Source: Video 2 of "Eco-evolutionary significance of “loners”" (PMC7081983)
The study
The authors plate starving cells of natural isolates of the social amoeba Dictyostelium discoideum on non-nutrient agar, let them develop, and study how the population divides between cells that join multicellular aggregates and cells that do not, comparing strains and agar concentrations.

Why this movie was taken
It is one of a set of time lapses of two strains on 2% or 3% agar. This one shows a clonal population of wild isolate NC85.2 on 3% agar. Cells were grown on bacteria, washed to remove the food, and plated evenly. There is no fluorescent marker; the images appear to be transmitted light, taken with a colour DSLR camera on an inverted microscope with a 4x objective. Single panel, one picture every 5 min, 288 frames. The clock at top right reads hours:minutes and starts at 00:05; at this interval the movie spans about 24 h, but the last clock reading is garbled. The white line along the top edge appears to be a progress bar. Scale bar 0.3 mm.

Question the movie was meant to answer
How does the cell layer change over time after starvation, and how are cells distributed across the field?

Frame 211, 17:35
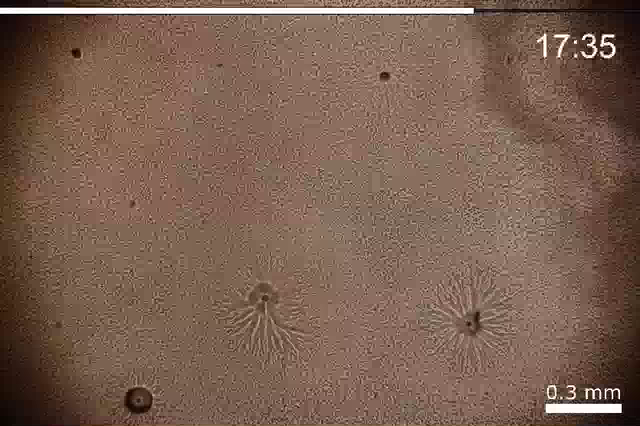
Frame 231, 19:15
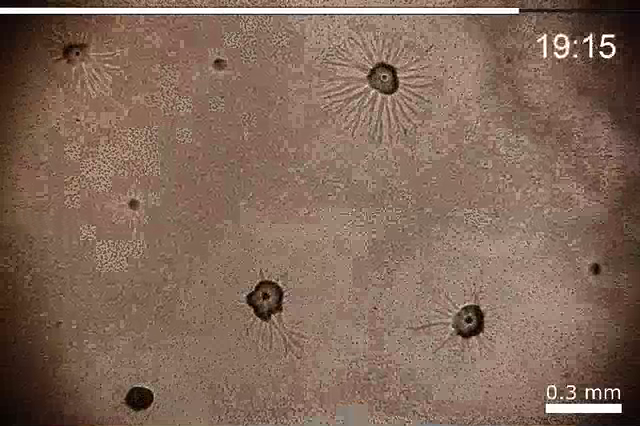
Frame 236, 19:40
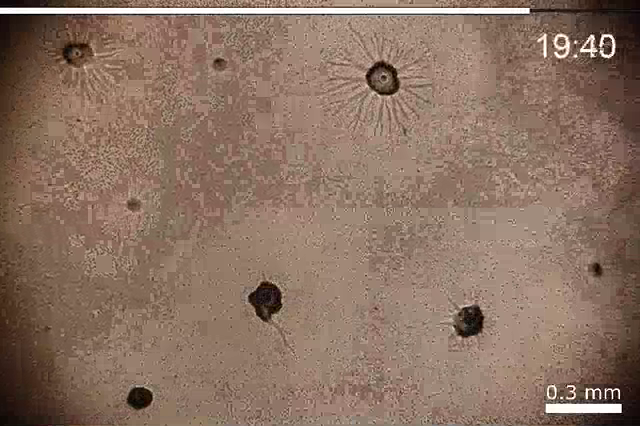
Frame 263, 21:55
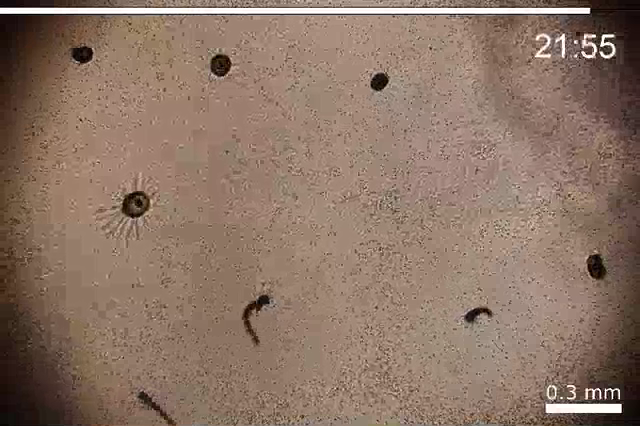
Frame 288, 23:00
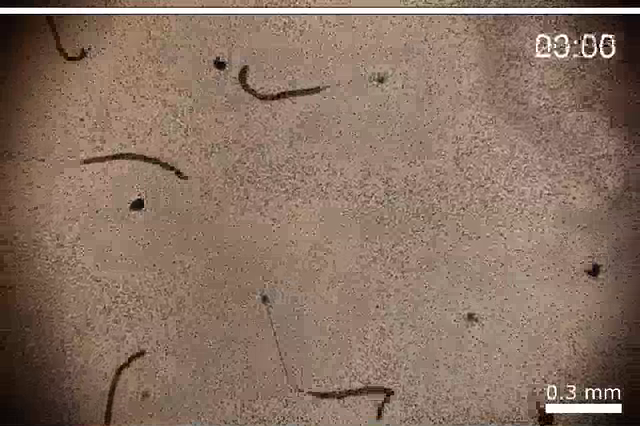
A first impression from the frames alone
Two kinds of leftover cells: a sparse, stable remnant inside harvested territories and a dense layer that was never harvested. Seen: after the lower mounds finish, separate cells persist around them as discrete dots, and they are still there after the slugs leave. The notes count about 210 in a 0.3 mm patch from 19:15 to the end, against about 530 before aggregation. The central-to-right layer stays dense with no centre of its own. Inference: non-aggregation may come from two processes. Some cells stay out although a working centre is next to them, while others may never meet a centre. If so, a loner fraction averaged over the field mixes an individual decision with the spacing and timing of centres. The stable count also suggests an early commitment window that closes, rather than slow continued recruitment.

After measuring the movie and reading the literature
Leftover amoebae: sparse near mounds, dense between them
After starving amoebae gather into mounds, about a quarter of the cells stay scattered in one cleared patch near a mound, while a patch lying between mounds keeps about four fifths of its cells; the paper already plots this contrast from the same movie, and the idea of two separate causes is untested.

What could not be tested comes first. Nothing here shows why a cell stayed out, or what it would do after 24 hours, and all counts come from two patches of one plate.

When starving Dictyostelium cells gather, some stay behind. The first reader saw two kinds: scattered cells in emptied ground and a dense layer never collected. The movie is too compressed for counting, so I used the authors' two close-ups, which I located inside it.

The contrast is real. In the patch near a centre, about 850-1,000 cells fall to about 220 during streaming and stay at 217-226 to the end. The reader's final number and stability hold; the starting number, 530, was about half the measured value. In the dense patch 861 cells become 704, a loss of 18%. From one early centre, density is low to 0.35 mm and high from about 0.45 to 0.70 mm.

Several measurements go against a simple reading. At the same distance from their nearest centre, 0.25-0.40 mm, the two patches differ about threefold, so distance alone is not enough; the dense patch's nearest centre worked late. The side of that patch facing the late centre lost 17%, the other thirds 11% and 9%, with a weak motion bias towards it. The layer was therefore being collected slowly, which speaks against 'never harvested' and for lateness. The patch as a whole shows no net drift, unlike the one near an early centre.

A stable count does not prove that a commitment window closed. Many leftover cells exchange places, so balanced gain and loss would look the same, and other centres still collect at 20:30-22:00.

One of three other fields, S4 on 3% agar, shows a similar layout by eye, its dense layer lasting about 11 hours to the end. The two 2% fields are mostly cleared. With one field per condition this only agrees with the paper's agar effect.

The main finding is in the source paper. S1 Fig measures cover against distance for every territory in this movie, and the close-ups are captioned as high and low loner density. The authors explain it with one random process, which needs no second kind of loner. An earlier study found leftover cells motile and able to aggregate after refeeding. What remains new is small: the time course, the difference at equal distance and the motion measures. Full-resolution counts around all centres, continued past 24 hours, would decide whether the outer layer is late, unreached or unresponsive.

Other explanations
Percentages overlap, because these are not all exclusive.
1. One random process whose outcome varies with place (authors' model: far cells lose quorum sooner). For: predicts more loners far away with no second class. Against: S5 keeps about 80% of its cells, so loss of neighbours is not obvious there; signal range is free in the model. About 40%.
2. Two separate processes, individual refusal near a centre and no contact far away (the reader). For: step between two patches; no whole-patch drift in S5. Against: S5 did lose cells, mostly on the side facing a late centre, with a weak motion bias; no test of individual cells. About 20%.
3. The dense layer is mainly late. For: 18% loss, faster on one side, centres still collecting at 20:30-22:00. Against: the S4 layer remains about 11 h to the end of the film, another strain and one field. About 35%.
4. Slow or damaged cells in the dense zone. For: rising frame-to-frame correlation. Against: pattern lost by lag 16; video coding may add to it. About 10%.
5. Compression artefact. True of S2 fine texture; the density contrast stands in S5 and S6. Under 3%.

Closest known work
PMC7081983 (opened, the source; nearest): same movie and same near-far contrast, explained by one process. Left as new: the time course in two patches, the flat outer level to 0.70 mm from one centre, equal-distance patches that differ, and the motion measures.
PMC4184345 (opened in passages): AX3, up to 15% non-aggregating cells; leftovers motile and able to aggregate after refeeding. Same: a motile remnant. Differs: no density against distance from a centre in the passages read.
PMC6408547, PMC5157950, PMC10027319: search results only, not opened; background.

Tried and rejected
Counting in S2: rejected, late texture does not match the close-ups. Whole-field contrast and cover maps: show zones only, follow compression and focus. Late-frame matching of close-ups failed; early frames worked. An unresponsive outer layer, which I favoured in part earlier: weakened by a check. Nearest-neighbour displacement in S6: median 5.9 um at 5 min against 9.3 for random points, 8.3 at 30 min, so many cells exchange places; a minority may be static (7.4% within 2 um at 30 min, 3.0% random). No single-cell tracks. Not pursued: S6 ends near 2.4 x 10^5 cells/cm2, about ten times the NC85.2 3% level near 22 x 10^3 in Fig 1D and S3G; the film layer is near 10^6/cm2, above the plated range there, and I found no plating density for the videos.

